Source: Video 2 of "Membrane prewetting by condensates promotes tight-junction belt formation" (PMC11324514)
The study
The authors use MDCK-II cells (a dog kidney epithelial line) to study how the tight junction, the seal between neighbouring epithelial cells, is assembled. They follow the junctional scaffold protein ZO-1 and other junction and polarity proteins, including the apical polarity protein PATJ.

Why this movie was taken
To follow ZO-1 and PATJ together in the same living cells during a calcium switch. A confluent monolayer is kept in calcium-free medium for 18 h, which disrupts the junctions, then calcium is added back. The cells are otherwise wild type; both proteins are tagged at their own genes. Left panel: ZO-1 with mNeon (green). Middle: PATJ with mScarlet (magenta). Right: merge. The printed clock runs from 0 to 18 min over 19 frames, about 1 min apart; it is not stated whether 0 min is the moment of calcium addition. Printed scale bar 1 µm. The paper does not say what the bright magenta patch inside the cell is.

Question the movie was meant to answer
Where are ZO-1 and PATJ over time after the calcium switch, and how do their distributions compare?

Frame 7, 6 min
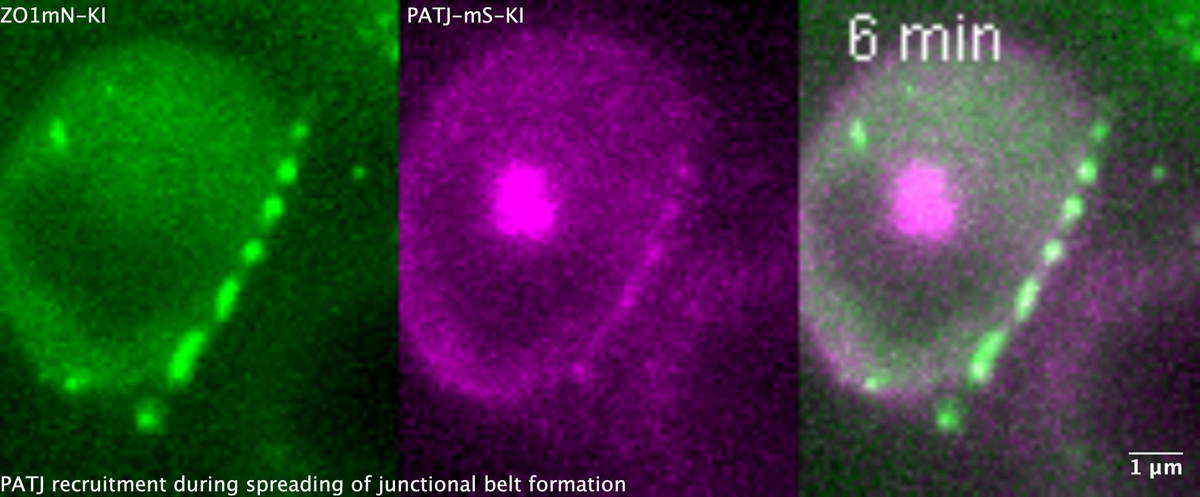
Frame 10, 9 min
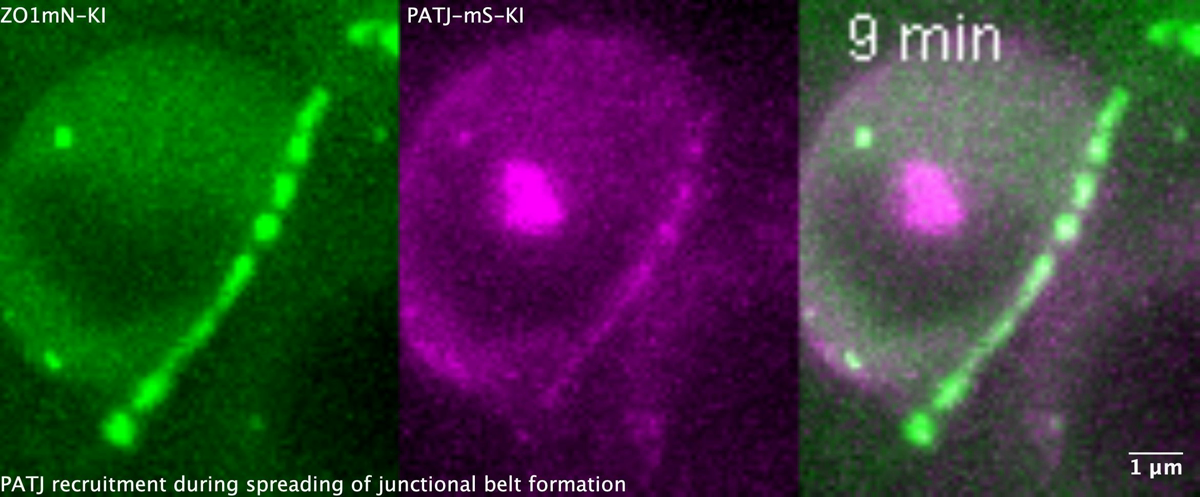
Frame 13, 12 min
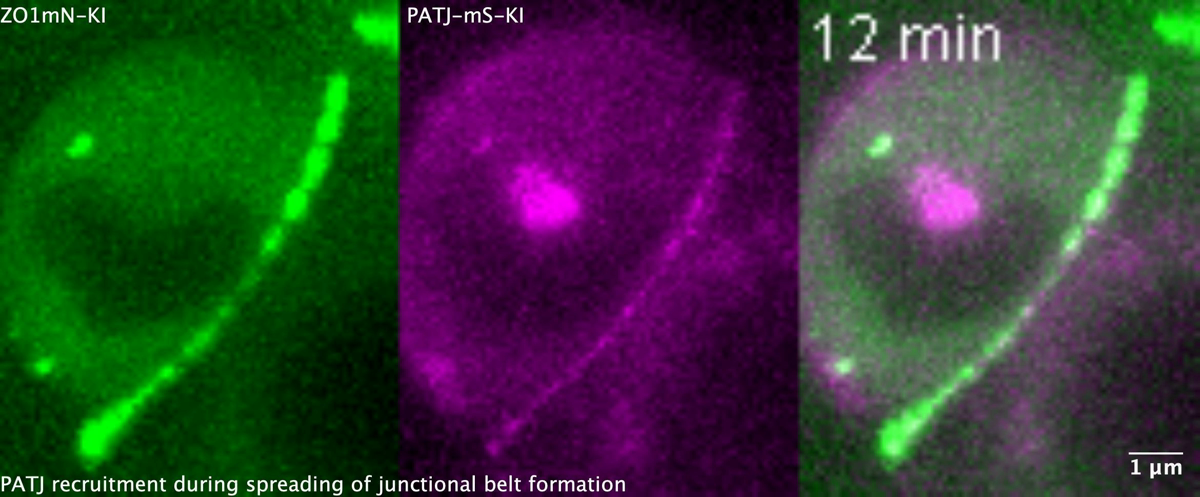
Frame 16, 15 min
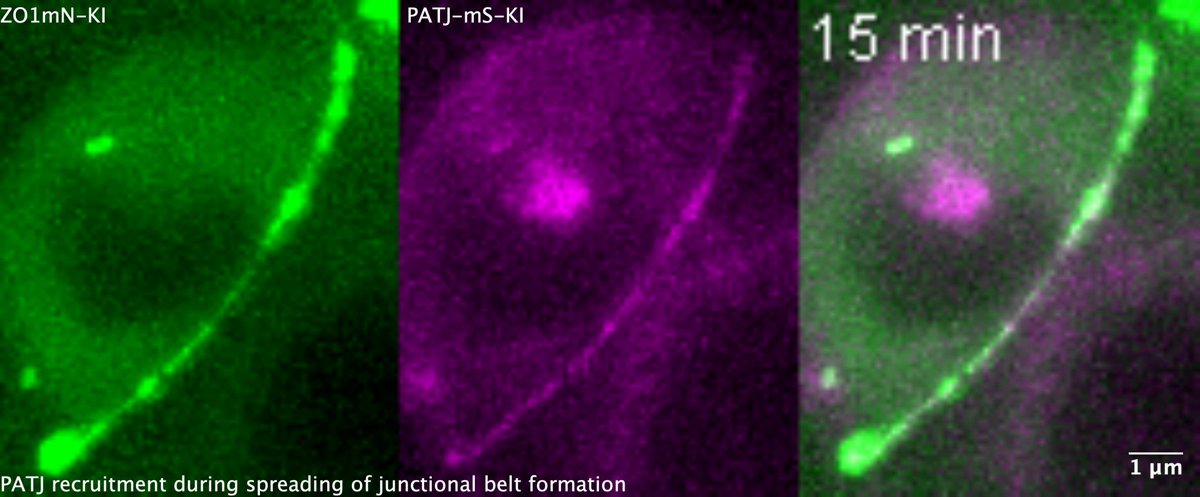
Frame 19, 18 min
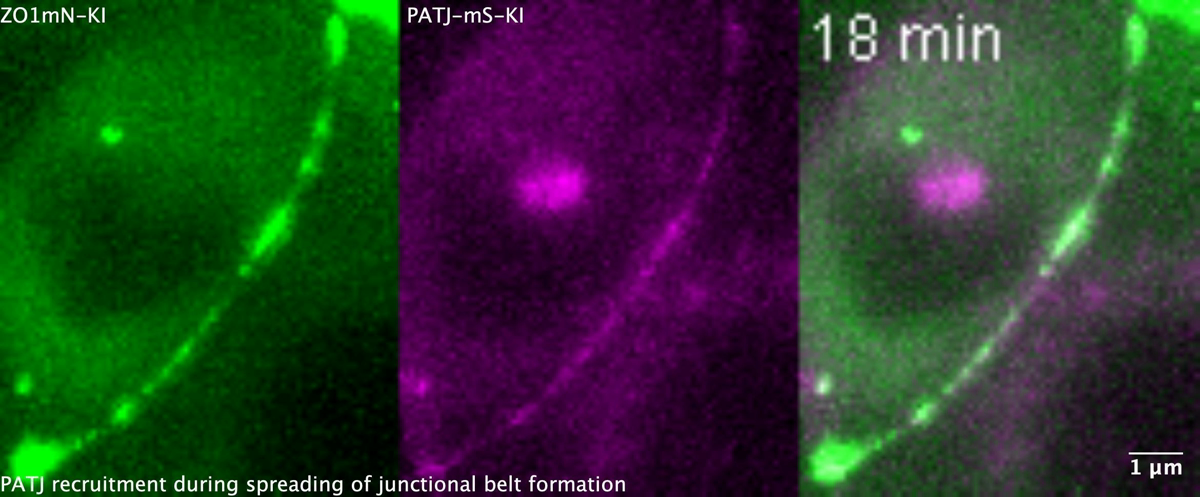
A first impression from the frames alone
Each half of the belt thins around the time it connects to a large ZO-1 end mass. Seen: the half next to the PATJ-poor terminal cluster meets that cluster at about 8–11 min, and this half draws out into a thread from about 9 min. The other half stays thick and beaded until its end approaches the second bright mass, just beyond the contact. Its separation from that mass becomes hard to see from about 13–17 min, and this half thins at 16–18 min. Inference: connection to an end mass may transmit pulling force along that segment, or open a path for ZO-1 to drain into the mass. This would explain why the two halves thin in sequence and why total contact ZO-1 stops rising. The notes record thinning in both halves but not this link to end attachment. One contact gives only two events, and the second end is partly cropped.

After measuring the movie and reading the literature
Junction belt halves thin in turn while lengthening
In one cell contact, the two halves of a new tight-junction belt thin one after the other as they lengthen; one of the two clearly starts thinning before it visibly joins the large ZO-1 clump at its end, and the other thins too close to its joining to tell.

The test that matters most came out split: of two joining events in one contact, thinning clearly precedes visible joining in one and cannot be separated from it in the other. Tests of cause (cutting, marking ZO-1, blocking myosin) cannot be run on these movies.

What is seen. ZO-1 beads along a new contact draw out into thin strands, the lower half first and the upper half later. Corrected for cytosolic decline, ZO-1 per unit length falls from 16.2 to 10.0 in the lower half and from 23.1 to 10.9 in the upper half; moving the boundaries does not remove this.

Upper end. Thinning begins at 13-14 min. The dark gap to the corner clump is still about 0.65 µm wide at 14-15 min and 0.5 µm at 16 min, and has only nearly closed at 17-18 min. The first reader placed this joining too early. Visible joining therefore did not start the thinning here.

Lower end. One local strand draws out from 6 min, while the gap to the cluster is still dark. Yet the average of the whole half falls only from 10 min, as the gap closes, and the contact's lengthening speeds up from 11 to about 20 px per min at that time. This end fits the first reader's idea as well as mine. The nearest bead also fuses with the cluster, which moves some ZO-1 into it.

Best explanation, about 50%. Thinning goes with lengthening. During most of it the summed ZO-1 is nearly constant after correction: 2397 and 2363 in the upper half (12 and 17 min), 3469 and 3492 in the lower half (11 and 16 min), while lengths rise. That speaks against drainage as the main cause, although clipping could hide loss from the thick upper half, and both sums do drop in the last frame. One condensate in Video 3 also narrows at its waist before fusing, although its left part narrows afterwards. Video 1 could not be scored.

Untested. What lengthens the contact, and whether hidden actin or membrane links pull before ZO-1 joins.

The source paper. Fig. 2a shows this cell without discussing thinning. Extended Data Fig. 2, opened on re-check, averages recruitment over many cells. Fig. 4 reports growing length and ZO-1, and the Discussion expects a response to stretch. The nearest other opened paper concerns myosin-2B and ZO-1 exchange in mature junctions.

What may be new is small: segment-wise ZO-1 thinning at nearly constant total, with PATJ kept in one of two halves. It rests on one contact.

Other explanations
1. Joining transmits pull to the segment: about 15%. For: at the lower end, 1 of 2 ends, mean thinning and a near-doubling of lengthening rate fall at frames 10-11, when the gap is closing. Against: at the upper end, 1 of 2, thinning and lengthening start 3-4 min before the gap nearly closes. A link through actin or membrane, invisible in ZO-1, is not excluded.
2. ZO-1 drains into the mass after joining: about 10%. For: the nearest thick bead fuses with the lower cluster and the near-cluster stretch falls from 2667 to 1331 in frames 11-14; uncorrected lower sum falls from 415 to 359 in frames 12-15. Against: corrected sums are nearly constant through most of the thinning in both halves; the lower mass grows from 83 to 187 before or during first faint bridging, frames 6-9. Clipping can hide loss from the upper half.
3. Maturation, with ZO-1 leaving and a PATJ-rich layer staying: about 20%. For: PATJ kept in the lower half. Against: near-constant ZO-1 sums.
4. Display clipping, decline of fluorescence, focus or tracing: about 5%. The halves change at different times, and boundary jitter does not remove the effect.

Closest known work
PMC11324514 (source; opened): same cell; elongation, fusion, fission, and an expectation that the belt responds to stretch. Differs: simulation and plots show growth, not thinning of segments in turn, and no relation to end masses.
PMC12346661 (opened at matched passages): in MDCK cells, loss of myosin-2B raises ZO-1 exchange and lowers junctional ZO-1. Shares actomyosin control of ZO-1; differs in being about mature junctions, with no elongation movie in the passages read.
PMC7383227 and PMC9740252 (abstracts only): ZO-1 under tension; tension and junction assembly.
Two directly relevant titles, Beutel 2019 and Schwayer 2019 (ZO-1 phase separation and flow), appear only as references in a check and were not readable, so absence from print is weakly tested. Left as possibly new: segment-by-segment thinning of ZO-1 at nearly constant total.

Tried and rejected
Decisive tests that cannot be run here: bleaching or conversion of ZO-1, laser cutting, myosin inhibition. Rejected: joining as a general trigger for both halves (upper end). Withdrawn from the first draft: 'no step in lengthening at joining' and 'thins before joining at both ends'. Video 1 scoring failed because strands fragment under the threshold; no count is claimed. In Video 3 the 'gap to next' column can be a vesicle beside the contact, so only the fusion at frame 42 and the pictures are used. Delta-L27-PATJ panels show little elongation and do not test the link.

